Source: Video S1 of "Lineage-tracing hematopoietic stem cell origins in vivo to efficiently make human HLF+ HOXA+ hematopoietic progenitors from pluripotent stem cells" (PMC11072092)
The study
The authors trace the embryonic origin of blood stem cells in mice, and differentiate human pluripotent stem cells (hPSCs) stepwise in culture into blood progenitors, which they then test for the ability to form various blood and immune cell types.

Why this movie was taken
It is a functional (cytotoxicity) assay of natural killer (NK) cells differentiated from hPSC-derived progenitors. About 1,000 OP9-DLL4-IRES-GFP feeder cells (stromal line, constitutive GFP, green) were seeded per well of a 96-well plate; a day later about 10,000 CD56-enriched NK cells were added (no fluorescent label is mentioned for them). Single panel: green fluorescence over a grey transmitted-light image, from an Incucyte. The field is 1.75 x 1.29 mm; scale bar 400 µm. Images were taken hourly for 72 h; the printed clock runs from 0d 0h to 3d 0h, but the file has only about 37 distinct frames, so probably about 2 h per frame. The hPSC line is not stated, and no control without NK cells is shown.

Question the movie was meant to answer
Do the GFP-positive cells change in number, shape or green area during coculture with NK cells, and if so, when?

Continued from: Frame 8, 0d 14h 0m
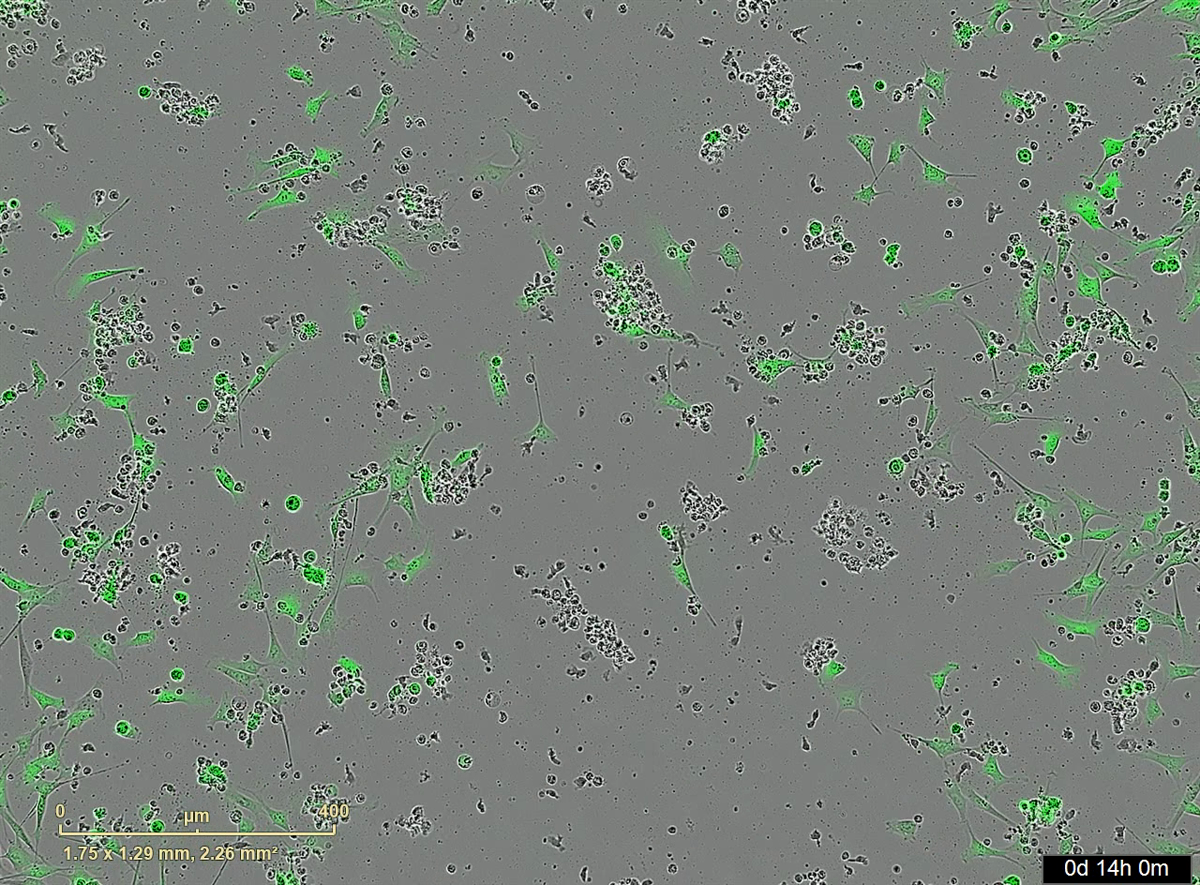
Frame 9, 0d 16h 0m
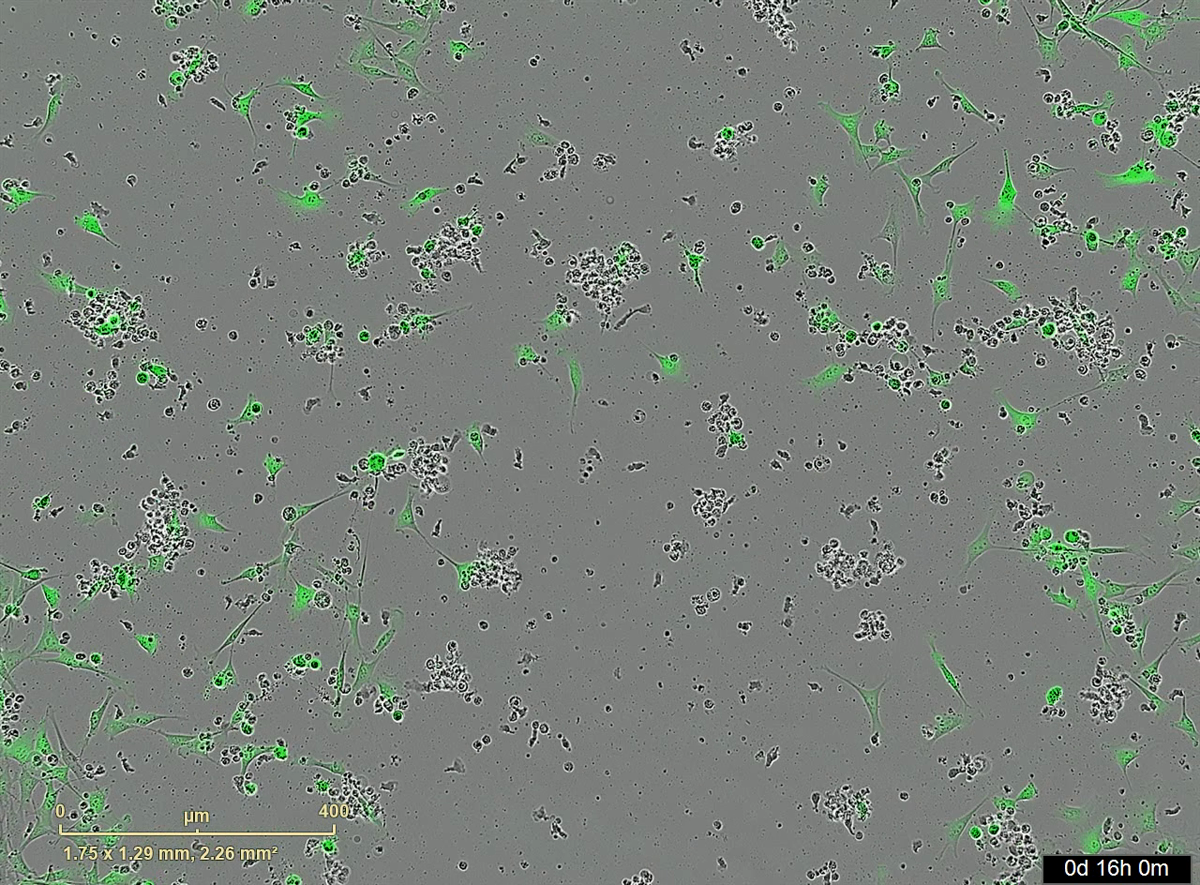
NK-associated clumps are passing from contracting their targets to emptying them. The dense upper-middle clump, threaded with GFP two hours ago, is now mostly unlabelled small cells with a few GFP-bright bodies, and the clump at lower right has similarly lost most of its GFP. Membrane failure and leakage would explain this, though remnants may have detached or lie hidden. At right, a swollen, dim GFP sphere beside debris looks like an intermediate: a dying feeder whose membrane has ballooned but still holds some cytosol, consistent with secondary necrosis.

The right-hand network has also broken up further. Small cells have gathered into a larger clump with only scattered GFP, and many thin feeders nearby are gone, so NK cells probably accumulate where targets are dying, although debris adds bulk.

Feeders outside these clumps often remain healthy-looking. The upper-right group is well spread, and one nearby GFP-bright cell has a broad fan opposite a long process, suggesting active migration. Loss therefore remains local.

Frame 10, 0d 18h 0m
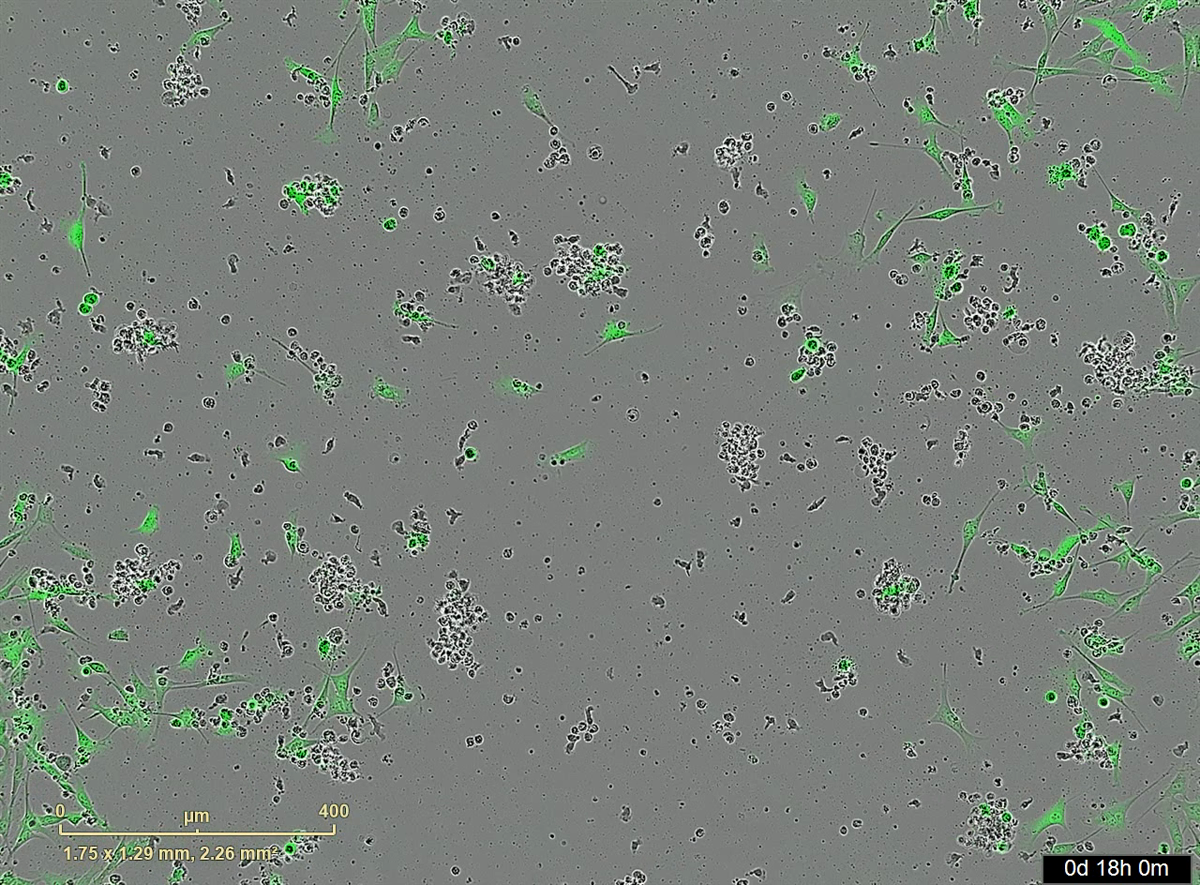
NK-associated clumps keep contracting, emptying and moving on, so feeder loss remains patchy. At upper right, where broad, bright feeders had spread, an isolated, intensely GFP-filled body is now densely knobbly, and a smaller one lies near where the network was. Both fit blebbing before the membrane fails. The swollen, dim GFP sphere is gone, as expected for a late remnant, though it may have detached. At upper left, a flat feeder has been replaced by a compact ball of GFP and small cells, probably a newly engaged target.

The small cells of the right-hand network have separated into a denser, mostly unlabelled clump farther right and smaller groups elsewhere. NK cells may disperse once local targets are spent, although loose debris would also shift.

Survivors still move and respread. In the right-hand feeder group below the network, elongated cells lie where two smooth, bright, rounded cells sat, fitting completed division, although neighbours could have moved in. A feeder above this group stays spread despite touching small cells, again showing uneven susceptibility.

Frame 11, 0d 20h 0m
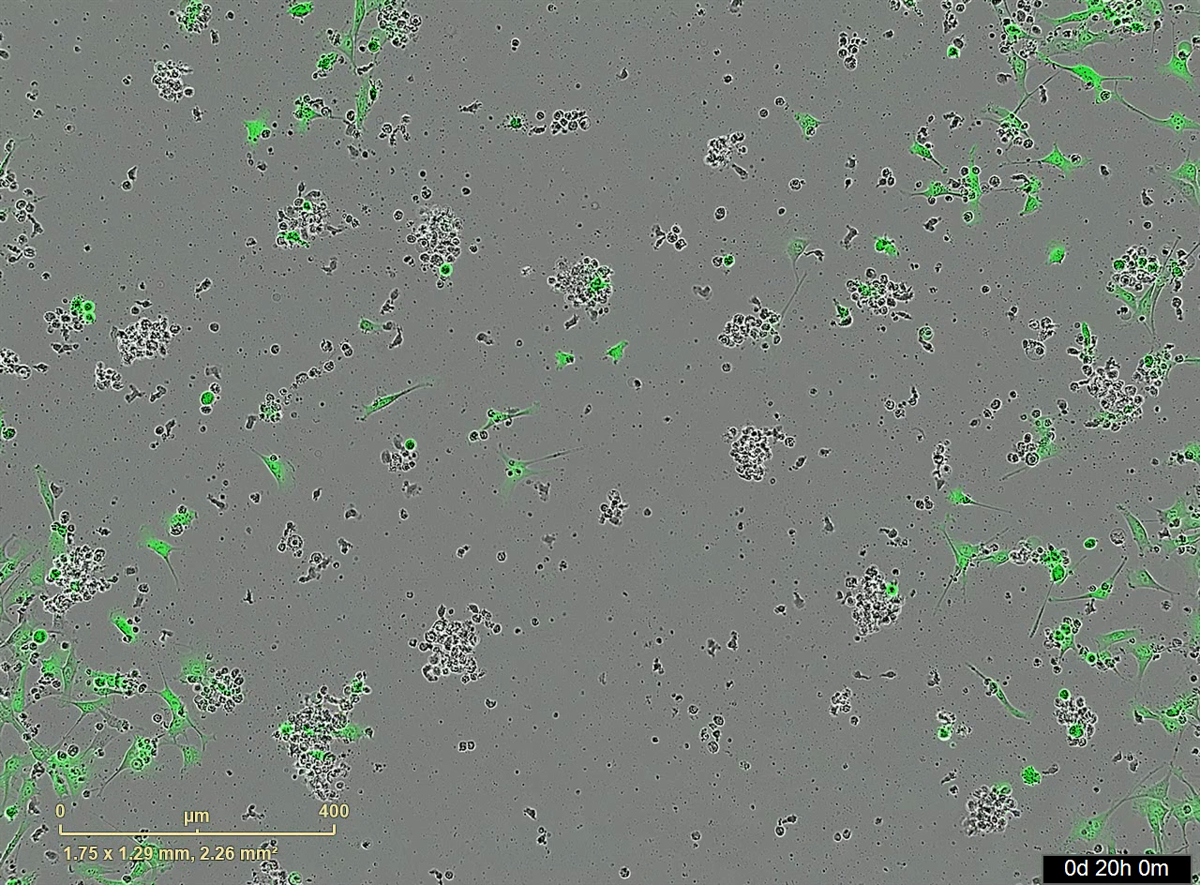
The NK-associated clumps are consolidating, and targets caught in them keep losing GFP. At lower left, a two-lobed feeder group with spread processes has been replaced by one large aggregate holding only GFP patches. A clump just above it has vanished from its place, so the two probably merged, through NK motility and adhesion or passive drift of sticky debris. The upper-left ball I read as a newly engaged target is now mostly unlabelled, with a little GFP left, consistent with contraction followed by leakage within about two hours.

New contraction continues elsewhere. At lower right, a flat feeder beside a clump is gone and a knobbly GFP body lies nearby, while the clump has lost most of its own GFP. In the right-hand feeder group, small cells now surround compact, bright GFP bodies.

Many feeders at the lower left and right remain flat and interlinked, and isolated spindle-shaped ones persist between clumps. Survival may partly reflect where NK cells have gathered, although some survivors still touch small cells.

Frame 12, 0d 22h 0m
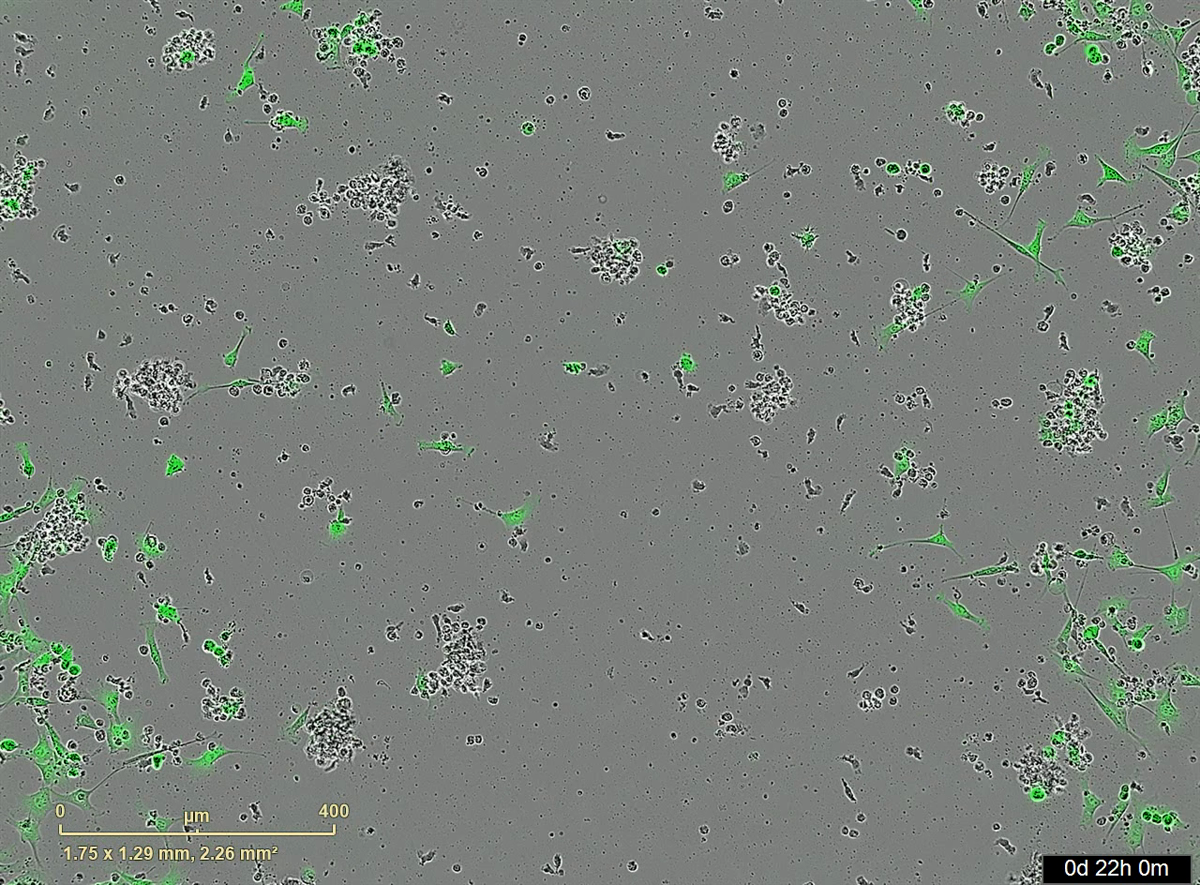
The NK-associated clumps are merging and clearing their targets, and feeder loss now reaches the groups that were still flat at 20 h. The large lower-left aggregate has tightened into a ball that has lost nearly all its GFP patches, consistent with leakage from dead feeders, though buried remnants could be masked. Two upper-left clumps have given way to one mostly unlabelled mass, probably by fusion. A large clump right of centre is gone from its place, so these aggregates can also disperse or drift away.

In the lower-left network, broad feeders have thinned out, leaving gaps, narrower cells and compact GFP-bright bodies beside small cells, as expected for contraction under attack. At lower right, rounded GFP bodies now lie near where feeders had spread; division could account for some of the smooth ones.

Survival remains uneven: spread feeders still border the lower-left clump, which has shifted upward along the network, and at upper right a feeder extends long, thin processes, so it is still adherent and probably migrating.

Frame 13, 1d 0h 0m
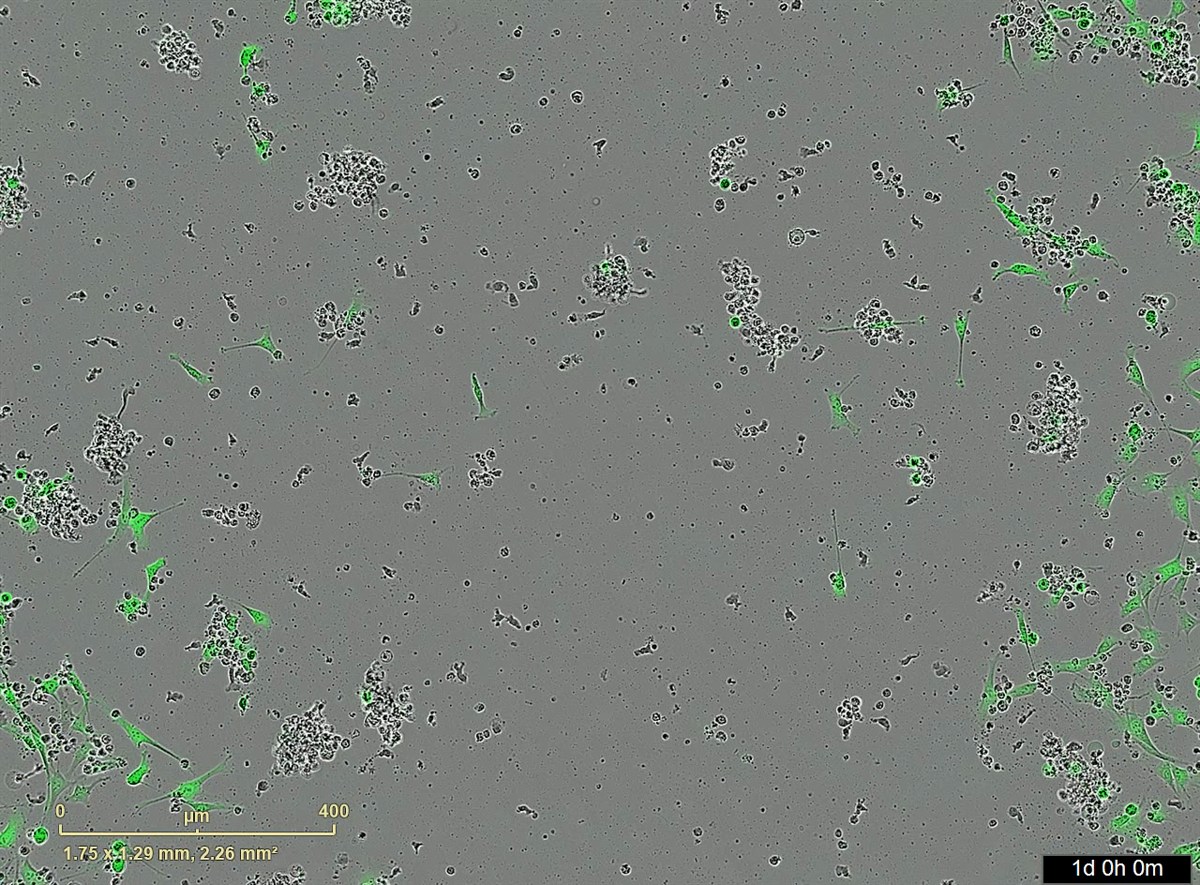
NK-associated clumps keep emptying and regrouping, while feeders that escape them stay attached and mobile. The large clump at the right, speckled with GFP at 22 h, has stayed roughly in place but is now almost entirely unlabelled, which is consistent with its trapped targets losing membrane integrity. Several isolated compact GFP bodies in the middle of the field are also gone, leaving it almost bare of feeders.

New contacts are forming. At lower left, a small clump and a nearby pair of GFP-bright bodies have given way to a larger mixed aggregate with GFP patches, probably by merging. At upper right, small cells now line elongated, GFP-rich feeders where spread cells had been more separate. This could be early engagement, since those feeders have not rounded.

Survivors remain substantial: the lower-right network is still interlinked, and at lower left spindle-shaped feeders with long processes lie where broader or rounded cells were, suggesting migration and respreading. Killing still seems limited by local encounters, by target susceptibility, or by both.

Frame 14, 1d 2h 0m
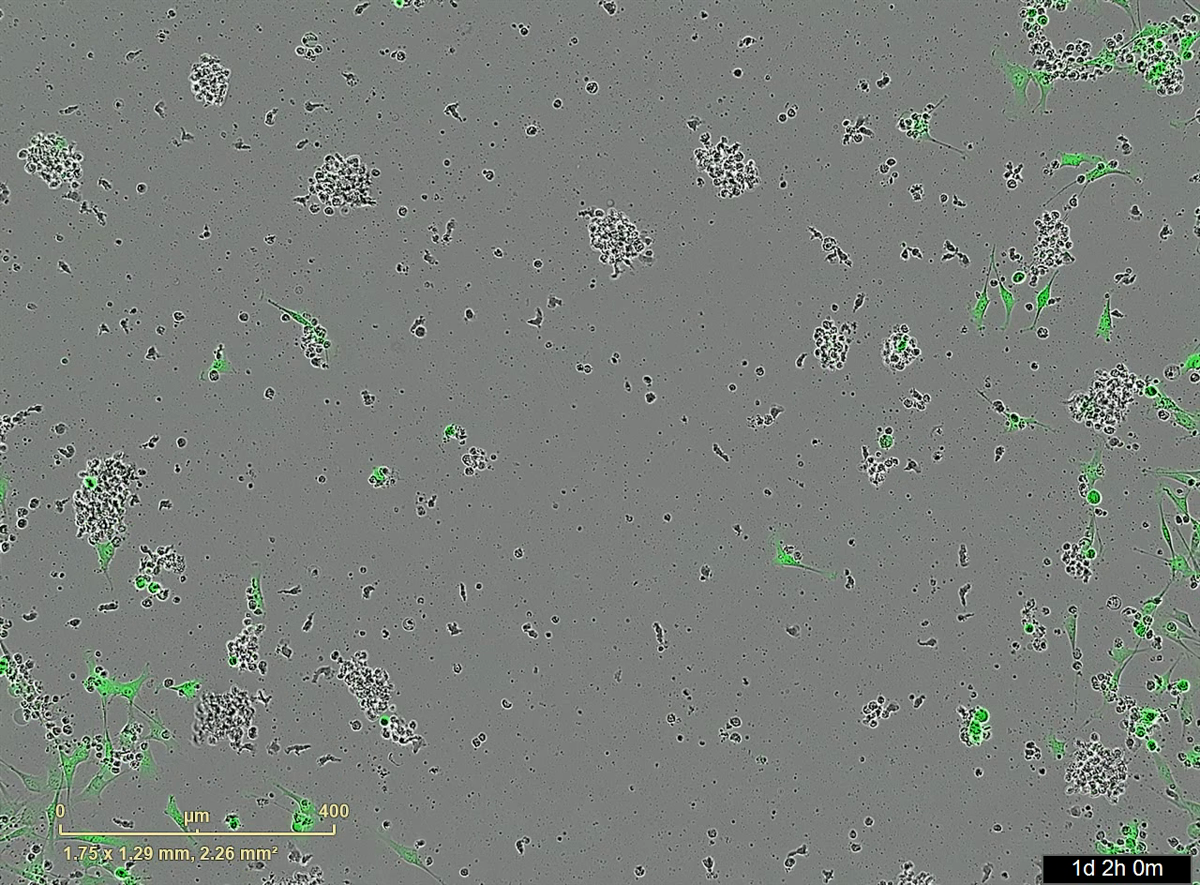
Feeders are contracting among small cells in the sparse middle of the field, while NK-associated clumps on the left keep emptying; GFP-positive area on the left has fallen by roughly 30% in two hours. Two thin, spread feeders left of centre have given way to small GFP-bright bodies held among small cells. Right of centre, a feeder stretched through a cluster has been replaced by a compact ball with GFP inside. Contraction under attack fits both, but compact bodies that keep their GFP may still be alive, and migrating cells cannot be matched with certainty across two hours.

At left, a mixed aggregate and its unlabelled neighbour have probably fused into one large mass that retains a single obvious GFP body, while a spread feeder still emerges from its edge. The GFP-speckled clump below is smaller and nearly emptied, consistent with leakage or detachment of dead targets.

The small cells lining the upper-right feeders now form a mostly unlabelled clump, and several spread feeders remain beside it, so that contact was not uniformly lethal. The lower-left and lower-right networks also persist, reshaped but adherent.

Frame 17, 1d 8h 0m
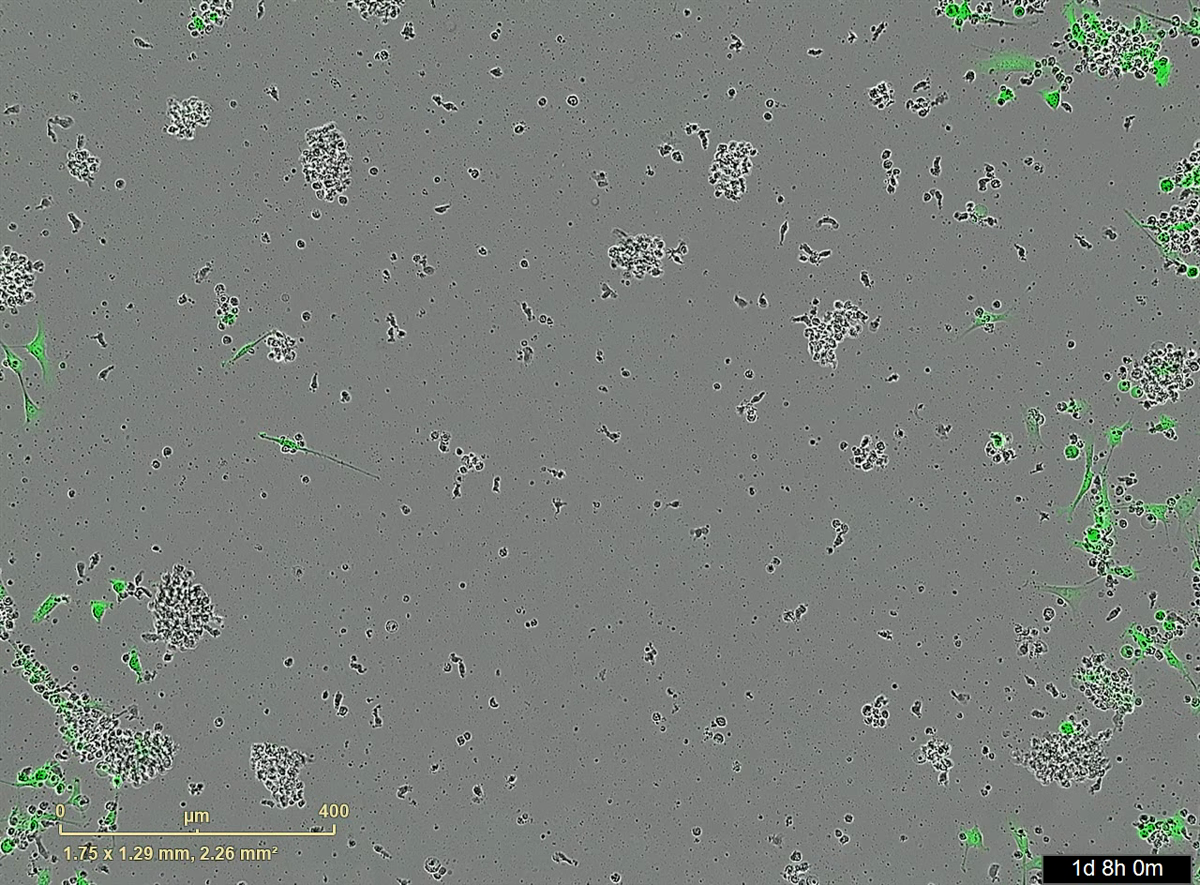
NK cells are breaking up the lower-left feeder network, while feeders at the right margin hold out longer. At lower left, the interlinked feeders narrowed stepwise as small cells packed along them; a dense, mostly unlabelled mass now occupies much of their site. At upper right small cells have also crowded around the feeders, but GFP-positive area there has not clearly fallen, and a broad, spread feeder still lies beside the crowd. The lower-right network held together at first, then was partly replaced by clumps with dim GFP, although some spread feeders remain.

A lone feeder right of centre gives the clearest probable sequence: spread beside small cells, it became a knobbly GFP body within about two hours, then only small unlabelled cells remained. That fits contact, apoptosis-like contraction, then leakage or detachment.

Contraction is not always fatal. Left of centre, a spread feeder reappeared near one of the compact bodies seen at 1d 2h, shortened among small cells, then lengthened again, so that body probably was or included a living feeder. Likewise, the bright rounded bodies at lower right were followed by two spread feeders, suggesting division, but neither persists there now.

